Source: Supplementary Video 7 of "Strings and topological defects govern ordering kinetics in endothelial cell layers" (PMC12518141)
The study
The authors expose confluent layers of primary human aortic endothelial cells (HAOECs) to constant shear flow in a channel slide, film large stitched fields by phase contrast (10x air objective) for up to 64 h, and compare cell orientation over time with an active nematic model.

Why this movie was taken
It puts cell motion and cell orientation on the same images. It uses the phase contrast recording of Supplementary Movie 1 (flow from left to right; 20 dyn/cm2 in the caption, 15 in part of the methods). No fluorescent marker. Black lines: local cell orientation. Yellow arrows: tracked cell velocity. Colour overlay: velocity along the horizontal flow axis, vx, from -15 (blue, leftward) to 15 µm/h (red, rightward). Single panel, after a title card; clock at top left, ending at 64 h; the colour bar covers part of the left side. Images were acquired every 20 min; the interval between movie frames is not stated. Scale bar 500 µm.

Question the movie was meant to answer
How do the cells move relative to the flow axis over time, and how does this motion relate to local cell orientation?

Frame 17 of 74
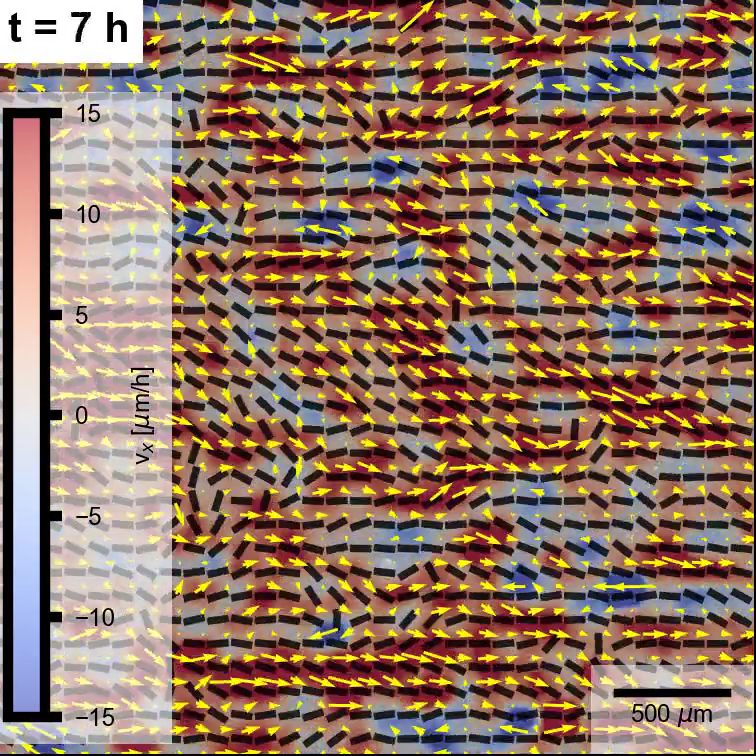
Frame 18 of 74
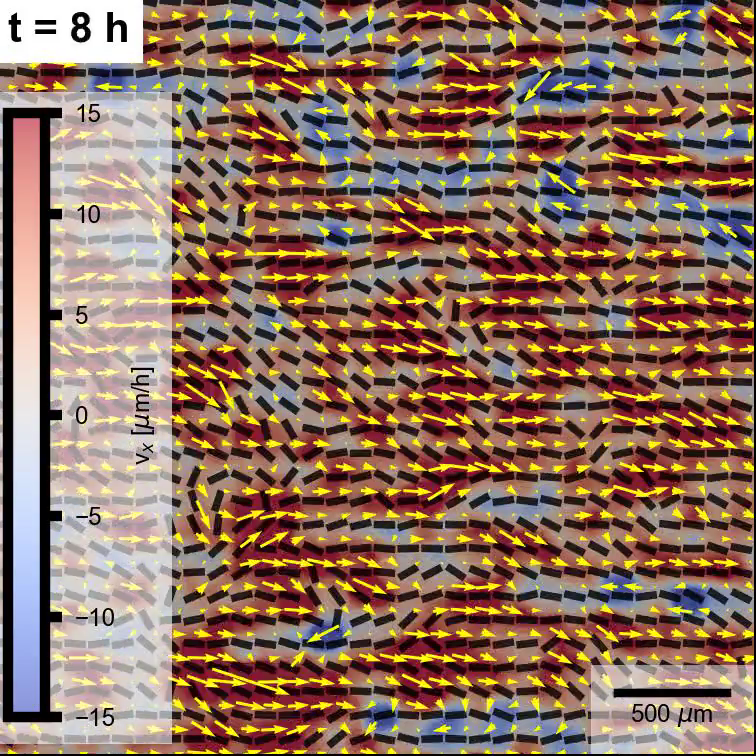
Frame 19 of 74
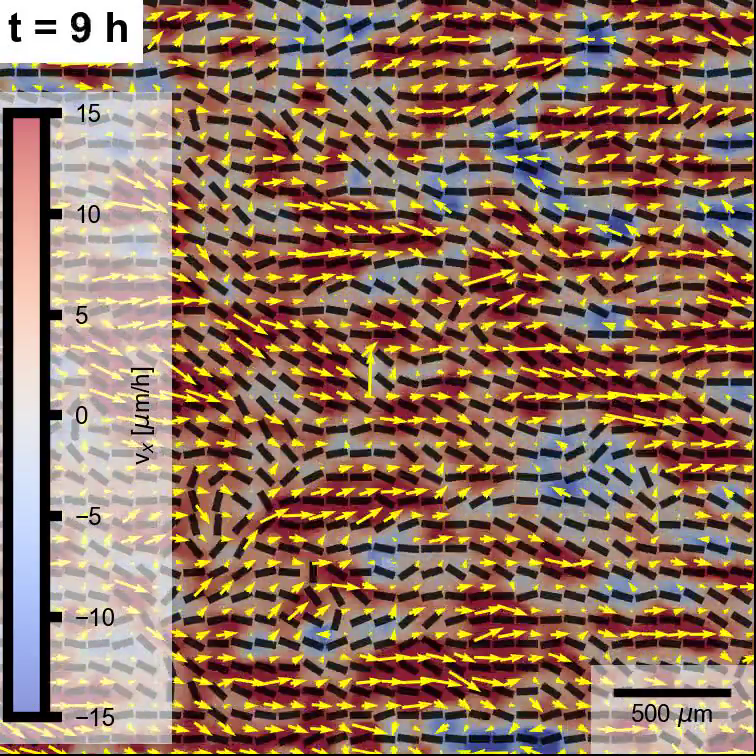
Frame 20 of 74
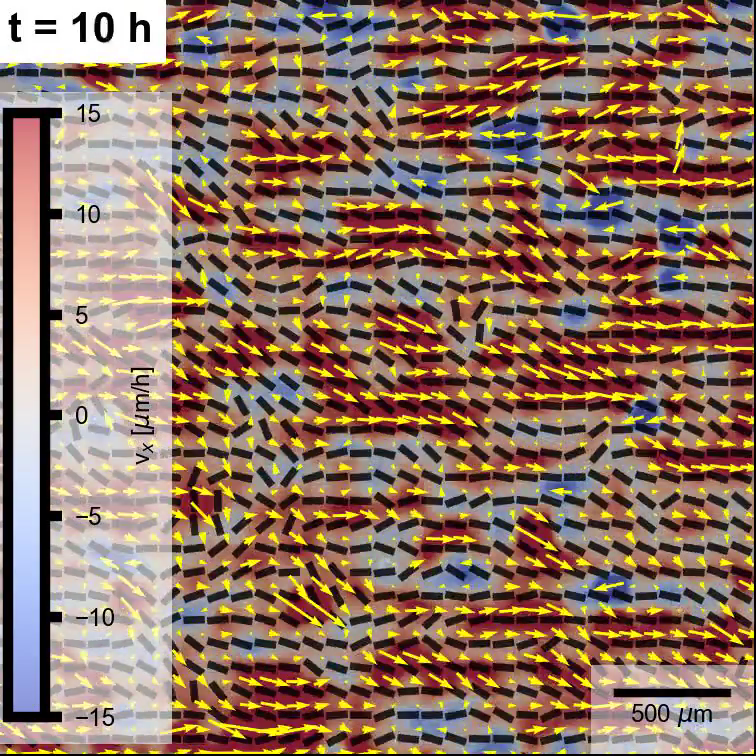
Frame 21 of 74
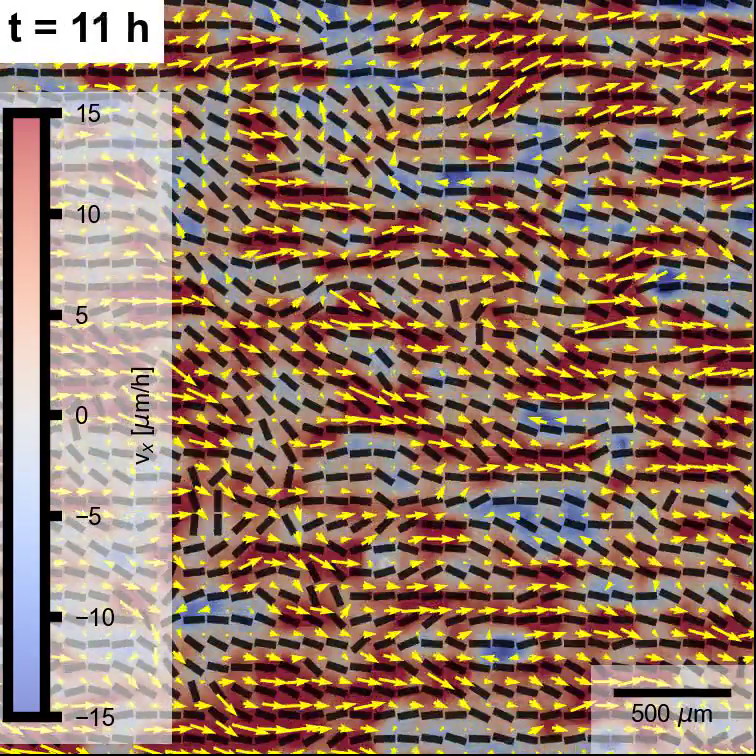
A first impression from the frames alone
Cell axes break mirror symmetry with a shared transient lean to the right of the flow. Axes lean about equally to both sides at 0 h. By 10 h, 43% lean more than 15° to the right of flow and only 10% to the left. The mean lean is about 17° near 30 h and about 8° at 64 h. A rotated camera would give a constant offset, so the change in time needs another cause. The lean peaks when order and net crawling are low, as if flow alignment weakens and an intrinsic oblique preference is exposed. Endothelial chirality is known from micropatterns, but attributing this lean to cell handedness is inference.

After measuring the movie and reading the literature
One-sided cell lean is real, already reported
In this one recording, artery-lining cells aligning with flow mostly lean to the right of it, but the paper already shows that the favoured side differs between experiments (4 of 6 one way, 2 the other), which speaks against a fixed handedness of the cells.

What cannot be tested comes first: there is one recording, no reversal of flow, no rotated slide, no drug, and no raw replicate. The cause of the lean is therefore untested.

What is seen is solid. Cells turning to lie along the flow do not approach it evenly from both sides. Right-leaning rods rise from 336 of 708 at 0 h to 515 of 724 at 10 h, and are still 518 of 735 at 64 h. The mean angle goes from +1.6° to -11°, to about -16° near 30 h and back to -7°. The change to 30 h and the change back both exclude zero in a block bootstrap. Movie 2 of the same layer agrees over a larger field, and raw phase contrast shows the same order of events, more weakly.

The word 'transient' needs narrowing. Nearly all of the change in the first 10 h is cells moving to one side (-10.4° of -11.1°). Nearly all of the decline after 30 h is smaller angles (5.9° of 6.8°), with the side imbalance kept. Peak lean coincides with poorest alignment, as the reader said; that weaker alignment causes it is inference.

The interpretation fails on replicates. A fixed handedness should choose one side. The paper counts four of six non-monotonic runs for one side and two for the other, and says that this breaks mirror symmetry and could come from self-generated torque of either sign. So both the effect and the evidence against a fixed handedness are in print. Six runs do not exclude a weak average bias. Published endothelial chirality on lines and rings has a consistent sign without flow.

Several measurements weaken any strong reading. Movie 2 begins with a small lean to the left. The balanced simulation still reads 1-2° over its full field, and its blocks can nearly all share a sign. A reference shifted by 8° nearly balances the last frame, and the velocity axis ends tilted by 6°. The Methods do not state how flow and image axes were matched. Tilt alone cannot produce the change in time, but it may supply part of the final angle. At 6-9 h the velocity axis leans more than the cells, against an otherwise consistent pattern. Net crawling was not re-measured.

What remains is the signed time course in one run of a reported, secondary effect. Interest is low. The deciding test is the signed angle in all nine runs measured against the channel walls.

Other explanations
(a) Fixed cell handedness (first reader). FOR: field-wide bias; endothelial chirality is published, on the right-leaning side for lines. AGAINST: favoured side is 4:2 over six runs, the reader's own refuting condition. Six runs cannot exclude a weak average bias. 5%.
(b) Slide or camera tilt alone. FOR: an -8° reference nearly balances the 64 h field (53% negative); the velocity axis also ends tilted, -6.3° [-7.2, -5.3], though these bootstraps treat arrows as independent; the Methods on mounting and imaging give no alignment of flow to image axis. AGAINST: the angle changes by -17.9° then +8.9°, both intervals excluding zero; at -8° the 30 h field is still 64% negative. 10% as the sole cause; about 50% that it adds to the late offset.
(c) Slightly oblique flow or other run-level cue amplified by collective ordering. FOR: coherent over millimetres; director leans more than the velocity axis by 2-6° in the bins after 9 h. AGAINST: no direct evidence; the 6-9 h bin goes the other way (velocity axis -11.7°, director -8.6°). 35%.
(d) Self-generated torque of run-dependent sign (authors). FOR: their added spin term makes one domain win in simulation. AGAINST: the sign is put in by hand; not tested in cells. 30%.
(e) Chance coarsening of local domains: z about 9 at 10 h, torque-free simulation nearly balanced; against this, 0 h has z about 4 the other way. Under 5% (part of unknown).
(f) Director-extraction artefact: raw phase contrast has the same sign and order of events, although weaker. 3% (part of unknown).

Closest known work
PMC12518141 (the source; opened) is nearest: same layer, same symmetry breaking, plotted as domain fraction. Left over: signed angle over time, and the split into early side choice and later change of angle, in one run.
PMC9585451 (opened, passages): mouse brain endothelial cells on 10-400 µm lines lean to one side (negative, right); static, confined, consistent sign, no flow.
PMC6527183 (opened, passages): HUVECs show clockwise/rightward chirality on rings; fixed handedness, not a flow-aligned sheet.
PMC9165505 (abstract only): endothelial sheets under flow as nematics, parallel or perpendicular; no left-right bias in the abstract.
Ref. 49 of the source (spontaneous rotation) was not found.

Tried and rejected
Hue decoding with a wrong wheel centre was discarded and redone. Arrow polarity: the rule of a check looked wrong by eye, and the replacement agreed with colour in 35%, so no signed velocity is used. Constant tilt as sole cause, chance coarsening and director artefact were tested and judged unlikely. Top/bottom difference in raw phase contrast is present at 0 h and not reproduced in the directors at later times, so treated as an imaging gradient. Drift test is weak: no vertical shift above 0.2 px, but the left patch showed an unexplained 7.5 px horizontal shift (it contains the fixed clock/scale-bar area or cell motion), and bright-spot tracking was not informative.

